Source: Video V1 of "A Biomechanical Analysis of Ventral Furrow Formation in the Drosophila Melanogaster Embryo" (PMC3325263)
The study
The authors film living Drosophila embryos in transverse section, track the tissue with a digitised mesh, and compare wild type and mutants with a 2D computer model in which cell forces can be switched on, off or shifted in time.

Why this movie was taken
It is the wild-type reference for the mutants and the simulations. The embryo carries Sqh-GFP (myosin II light chain; white is more signal). Single panel, dorsal up, ventral down. Filming was planned from mid-cellularisation. The embryo stood with its posterior end facing the objective of a two-photon microscope, imaged about 110 µm in from that end. The epithelium is at first a ring of columnar cells, apical ends outward against the vitelline membrane and basal ends toward the central yolk. Images were acquired every 45 s; it is not stated that each movie frame is one acquisition, and no clock is printed. Scale bar 20 µm. Text under the embryo is added by the authors.

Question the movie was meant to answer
How do cell shape, epithelial thickness, tissue position and myosin II distribution change over time around the cross-section, and do regions differ?

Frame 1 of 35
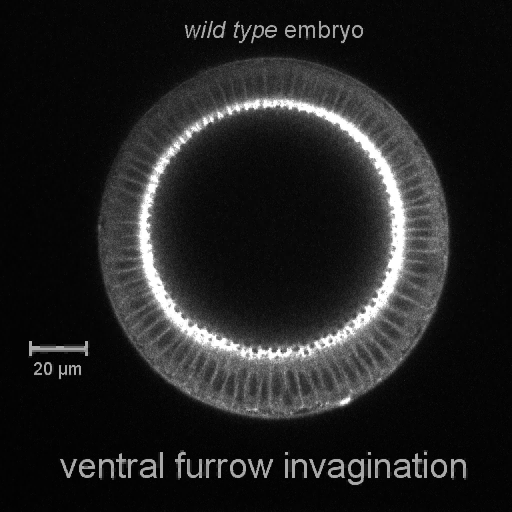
The embryo is finishing cellularisation, when membrane furrows grow inward between the nuclei and turn a syncytium into an epithelium around the yolk. Myosin II is concentrated in a nearly continuous ring at the basal, yolk-facing side, where the furrow tips lie. Known work places actomyosin there in rings that narrow and help close the cell bases. Faint radial lines mark the lateral membranes, and the dark elongated gaps between them are probably nuclei, which exclude Sqh-GFP.

The ring of cells is not uniform. The ventral epithelium is already thicker, roughly 22 µm against about 15-16 µm dorsally and laterally, so ventral furrows have probably advanced further. Basal myosin also looks thinner and patchier at the ventral midline, perhaps an early sign of basal loss there, though one frame cannot show a trend.

In wild type, Twist and Snail direct ventral mesoderm cells to move myosin to their apices, constrict and fold inward. Here the apical surface carries only weak, scattered ventral signal and one bright ventrolateral spot of uncertain origin. No furrow is visible and the outline is still round. The movie can now test how myosin redistribution relates to cell shape, and whether lateral and dorsal tissue also moves or thins.

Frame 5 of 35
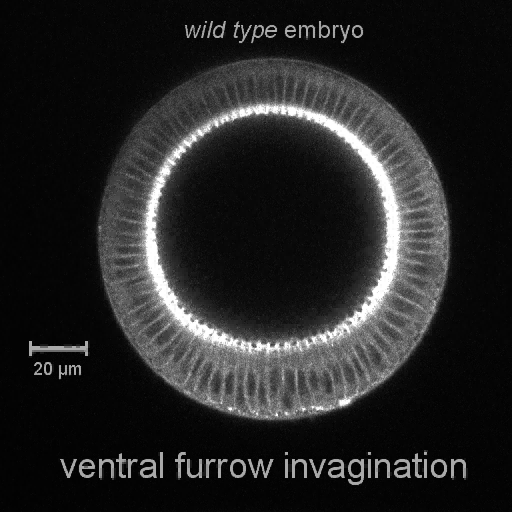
Cellularisation is still running all around the embryo, and ventral cells are beginning to build up apical myosin. The basal myosin ring moves inward by about 2 µm dorsally and laterally and nearly 3 µm ventrally, while the outer outline stays fixed. The cells therefore lengthen basally, probably as membrane is added and the furrows enclose more cytoplasm. If each frame is one acquisition, this takes about 3 min, a rate close to the fast phase of furrow ingression known from other work.

At the ventral apical surface, a few weak spots have become a broken row of Sqh-GFP puncta. This probably marks early recruitment of myosin downstream of Twist and Snail. The surface is not indented, so the myosin has not yet visibly bent the tissue.

Most of the apical rise comes in the first two frames, while ventral basal myosin is nearly unchanged. The basal signal then starts to fall, by roughly a quarter at the end of the interval. Lateral basal myosin falls somewhat less, but it is too bright to measure well, so a specifically ventral loss is only suggested. Apical accumulation therefore begins just before basal loss. The bright ventrolateral spot stays in place and remains unexplained.

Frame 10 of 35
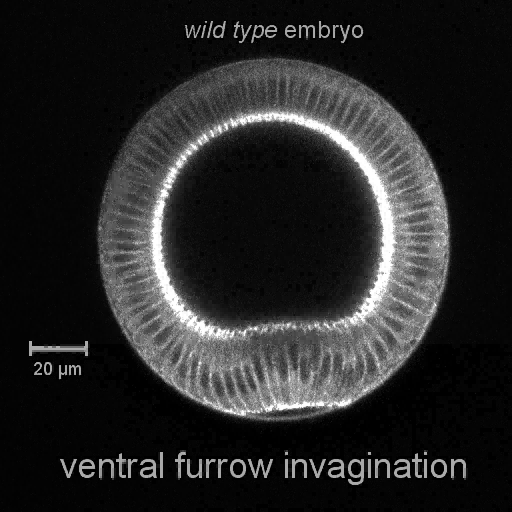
Ventral cells have begun apical constriction, and their myosin is now bending the epithelium. The scattered apical puncta join into a nearly continuous Sqh-GFP band, and the surface then flattens and pulls about 4 µm away from the vitelline membrane. Lateral membranes near the midline converge towards this band, as expected if the cell apices are narrowing.

The basal side moves further, about 6-7 µm towards the yolk, so midline cells also lengthen by roughly 2-3 µm. Constricting apices probably drive cytoplasm basally, and the dark, probably nuclear, zones there also lie deeper. Continuing furrow ingression could add some of this length, since dorsal and lateral cells still grow by about 2-3 µm.

Basal myosin now thins clearly along the ventral side but stays strong elsewhere. Its loss follows apical accumulation and probably lets the cell bases widen. The bright ventrolateral spot touches the edge of the apical band but keeps its place as the surface beside it pulls away, so it is probably attached to the vitelline membrane rather than early apical myosin.

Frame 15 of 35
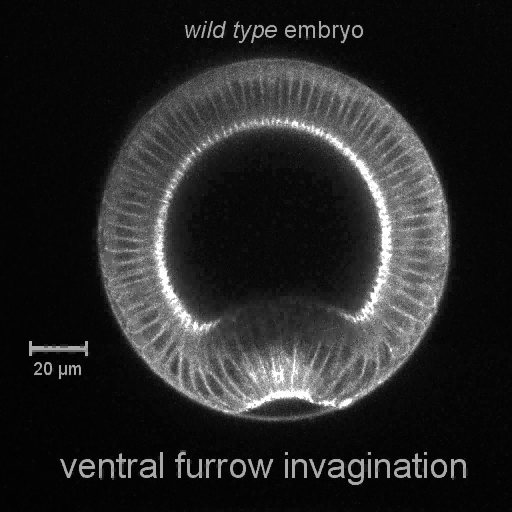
The ventral furrow is now deepening, as mesoderm cells change from columns to wedges. Their apical myosin condenses into a dense arch at the midline, and the apices now lie about 7-8 µm from the vitelline membrane, roughly twice the earlier gap. The basal side bulges about 10 µm further into the yolk, so midline cells lengthen from about 28 to 34 µm. Cytoplasm squeezed from narrowing apices probably fills the widening bases.

Ventral basal myosin first breaks into remnants and then almost disappears across some 45-50 µm, with sharp borders against the ventrolateral cells that keep it. This supports basal release as an aid to expansion, though the timing alone cannot show that expansion needs it. In other work, holding basal myosin at its earlier level before folding slowed this lengthening and blocked invagination [PMC6276876]. Signal also rises along midline lateral membranes, through crowding, lateral myosin recruitment or both.

Flanking cells tilt and curve toward the furrow, probably pulled by its constricting apices. Dorsal cells gain only about 2-3 µm as their basal myosin weakens, so late cellularisation probably still contributes there.

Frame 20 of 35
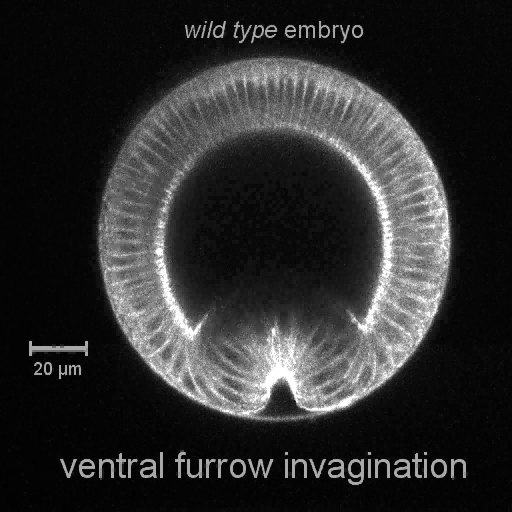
The ventral furrow is turning from a shallow arch into a steep-walled groove, as the constricting mesoderm is drawn inward and its neighbours close in. The groove deepens from about 7 to 13 µm while its mouth narrows from roughly 26 to 15 µm, with the sharpest change in shape near the end. Flanking cells bend strongly toward it, their outer ends against the vitelline membrane, and are probably pulled by the dense apical myosin.

Midline cells probably begin to shorten. Their apices move inward by about 6-7 µm while the basal dome seems to advance less, although its edge is too faint to measure well. Bright signal along their lateral membranes could reflect lateral contraction, crowding or both.

Lateral cells now start to move as well: their columns shift about 2 µm ventrally on each side, which they had not clearly done before. The ventral ends of the remaining basal myosin do not yet close in. They hook toward the yolk, and the gap between them widens from about 50 to 58 µm as the mesoderm bulges through it and basal loss perhaps spreads. Basal myosin fades most dorsally, where cells gain only about 1 µm, but persists laterally. Whether this lateral tissue pushes the furrow or merely follows cannot be told here.

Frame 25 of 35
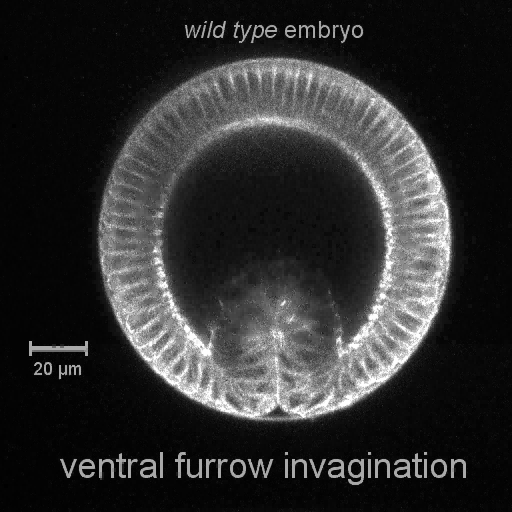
The mesoderm is now internalising as a closed tube, and the neighbouring tissue follows it. The groove walls meet within the first two or three frames, leaving a thin midline seam above a small ventral notch, while the tip of the apical myosin goes on inward from about 16 to 30 µm deep. The faint basal dome now advances too, by roughly 10 µm. Midline cells look about 27 µm long, against 34 µm earlier, supporting the shortening suspected before, which could help push the tip inward.

The dense apical myosin dims to a seam and a small tip focus. This could be dispersal or disassembly, or signal lost in deeper tissue.

Lateral cells and the ventral ends of the basal myosin move about 7 µm ventrally on each side, closing the gap between the ends from 58 to 45 µm. Dorsal cells shorten by 1-2 µm and lateral cells by about 1 µm, reversing their earlier growth. This could be stretch by the furrow, but in other work ectoderm shortens even when mesoderm invagination is inhibited [PMC9081377], so active shortening that pushes on the furrow is also possible. Lateral basal myosin becomes beaded. The dorsal basal band brightens by about half; the paper's bicoid nanos torso-like mutant shows no such recovery, so it may belong to posterior tissue rather than to the ectoderm in general.

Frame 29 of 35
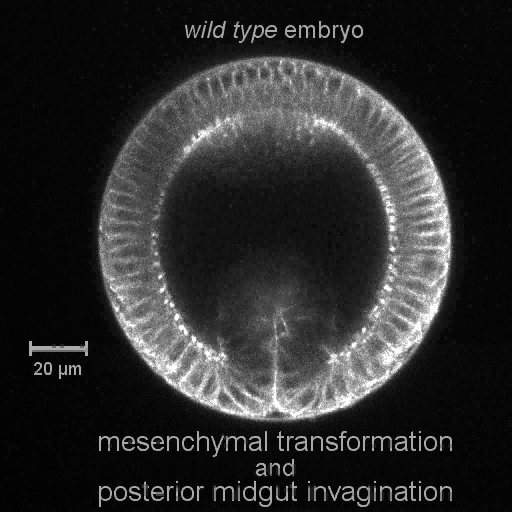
The mesoderm is now almost fully inside, and the ectoderm flanks are closing the ventral surface behind it. The midline seam, where the infolded apices face each other, reaches from about 30 to 37 µm deep, while the ventral notch shrinks to a slit. The ventral ends of the basal myosin approach from about 45 to 36 µm apart, and the cells beside the seam stretch obliquely toward the midline.

Inside, mesoderm cell borders fade into haze and the seam ends in a small fork. This fits the authors' label of mesenchymal transformation, with loss of epithelial order, but scattering in deep tissue could also blur them; no cell is seen separating.

Dorsally, cells go on shortening, to about 20 µm. The midline basal myosin band then breaks up over the last two frames, leaving bright flanks, and rounded profiles begin to replace the tall dorsal columns. Posterior midgut invagination and axial tissue flow have probably begun bringing different cells into the section. The shortening itself does not need that: in the paper's bicoid nanos torso-like mutant, whose movie shows no midgut pocket, dorsal cells also shorten once the furrow has closed, from about 32 to 26 µm.

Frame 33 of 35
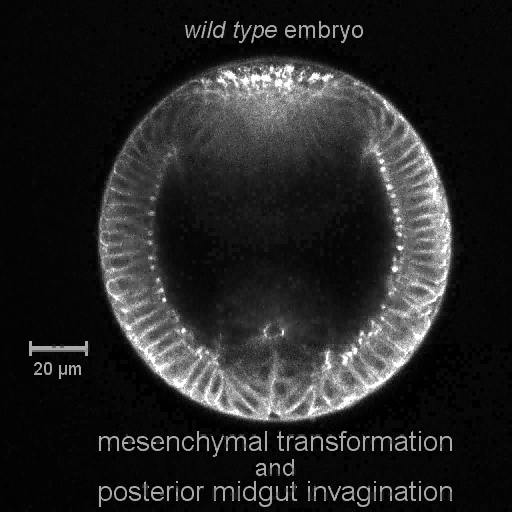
The posterior midgut primordium is now moving into the section dorsally, probably carried forward from the posterior pole by germband extension. Dorsal columns first give way to two or three rows of polygonal profiles, so these cells are cut across their long axes and must be tilted along the embryo's length. In the last frame dense myosin clusters abruptly appear beneath a gap from the vitelline membrane. They are probably constricting midgut apices, which other work links to Fog signalling [PMC4636290], and probably arrived by movement rather than local recruitment. The dorsal gap in basal myosin widens from about 30 to 69 µm, strengthening the view that dorsal cells are being replaced in this plane.

Lateral cells stay columnar but shorten by another 2 µm or so, so the thinning is not confined to the dorsal side.

Ventrally, the seam's fork rounds into a myosin-lined ring about 7 µm wide, probably a remnant lumen enclosed by mesoderm apices. Its inner tip retreats to about 33 µm deep and the flanking basal myosin stops converging, so inward movement has ended here. Relaxation or a changed section could explain the retreat; no mesoderm cell visibly detaches.

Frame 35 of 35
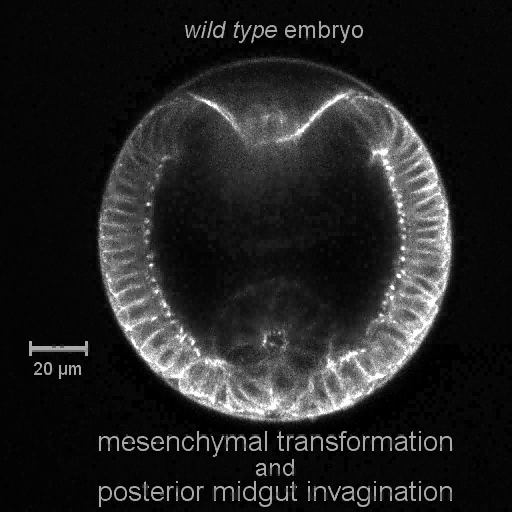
The posterior midgut primordium now appears as a deep dorsal pocket, folded in on the side opposite the mesoderm. Its clustered apical myosin gives way first to a beaded rim above a hazy bowl, then to a smooth, bright cup about 57 µm wide, with its floor roughly 29 µm below the vitelline membrane. This supports reading the clusters as midgut apices. Apical constriction probably shapes the cup, but most of the deepening comes within one frame, so much of it is probably a formed pocket sliding through the plane with germband extension. Faint profiles inside could be pole cells, which midgut tissue is known to carry in.

Ventrally, the ectoderm has nearly closed over the mesoderm: the notch persists as a small gap under the vitelline membrane and by the end is only a shallow, faint dimple. The seam breaks up, and flanking cells look shorter and more upright. The myosin-lined lumen persists but settles about 3 µm back toward the surface, and flanking basal myosin barely converges, so internalisation looks complete. Mesoderm order is fading, but no cell visibly separates. Lateral cells remain columnar with beaded basal myosin, though they are shorter still.

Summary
Ventral mesoderm cells fold inward as myosin II rises apically and is lost basally, and they change shape in sequence. Times assume one frame per 45 s acquisition. Cells finishing cellularisation first lengthen all around the yolk, while apical puncta appear ventrally by about 3 min (frame 5). By about 7 min (frame 10) the puncta form a band, the apices constrict and ventral basal myosin thins. By 10-11 min (frame 15) midline cells reach about 34 µm and most ventral basal myosin is gone. A steep groove forms by 14 min (frame 20), as lateral cells start to move ventrally. Its walls meet by about 16 min (frame 22), as midline cells apparently shorten and lateral tissue moves faster. By 21 min (frame 29) the mesoderm is nearly all inside, and by 25 min (frame 35) the ectoderm has closed over it except for a shallow dimple. The posterior midgut cup meanwhile enters dorsally, probably carried by germband extension. Apical constriction, basal release and cell shortening probably act together, but the movie shows their order rather than their separate forces. In the paper's concertina/t48 mutant, ventral basal myosin is lost although no furrow forms, so basal loss alone is not enough to fold the tissue.

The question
The movie answers this partly. It clearly shows that regions differ. Ventral cells gain apical myosin, lose basal myosin, lengthen, become wedges and internalise (frames 5-20). Lateral cells stay columnar and keep basal myosin longest, thickening from about 17 to 22-23 µm by frame 20, then thinning to about 17 µm by frame 35. The ventral ends of their basal myosin first draw apart to about 58 µm (frame 20), then approach to about 36 µm (frame 29). Dorsal cells lengthen from about 16 to 24 µm, then shorten to about 20 µm by frame 28. The bicoid nanos torso-like mutant shows dorsal shortening without a midgut pocket, so this need not come from midgut movement, but wild-type dorsal changes after that mix shape change with cells replaced by axial flow. Midline shortening is less certain because basal borders fade. Forces, cell separation and whether ectoderm pushes or follows remain unresolved.

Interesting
1. The remaining basal myosin ends in bright hooks toward the yolk beside the furrow (frame 20). The bulging mesoderm may lift a continuous basal network, or a tense edge may curl free. The concertina/t48 mutant loses ventral basal myosin without a bulge and shows no hooks, which fits lifting; the bicoid nanos torso-like mutant bulges but shows clumps instead, so a bulge alone may not suffice. The hooks are clear, their cause uncertain. Laser cuts at the hooks, with Snail and membrane markers, would test for tension and show which cells carry them.

2. Lateral basal myosin changes from a band into regularly spaced beads (frames 25-35). These may be basal rings closing cell by cell, at about one bead per cell. Confidence is moderate, as a section cannot show rings. En face imaging of myosin and membrane would show whether each bead is a closing ring, and mutants with defective basal closure would test the link.

3. A myosin-lined ring about 7 µm wide persists inside the mesoderm (frames 33-35). Apical polarity may outlast internalisation, delaying dispersal. Confidence is low to moderate. Imaging apical and junction markers in three dimensions until cells disperse would test this.

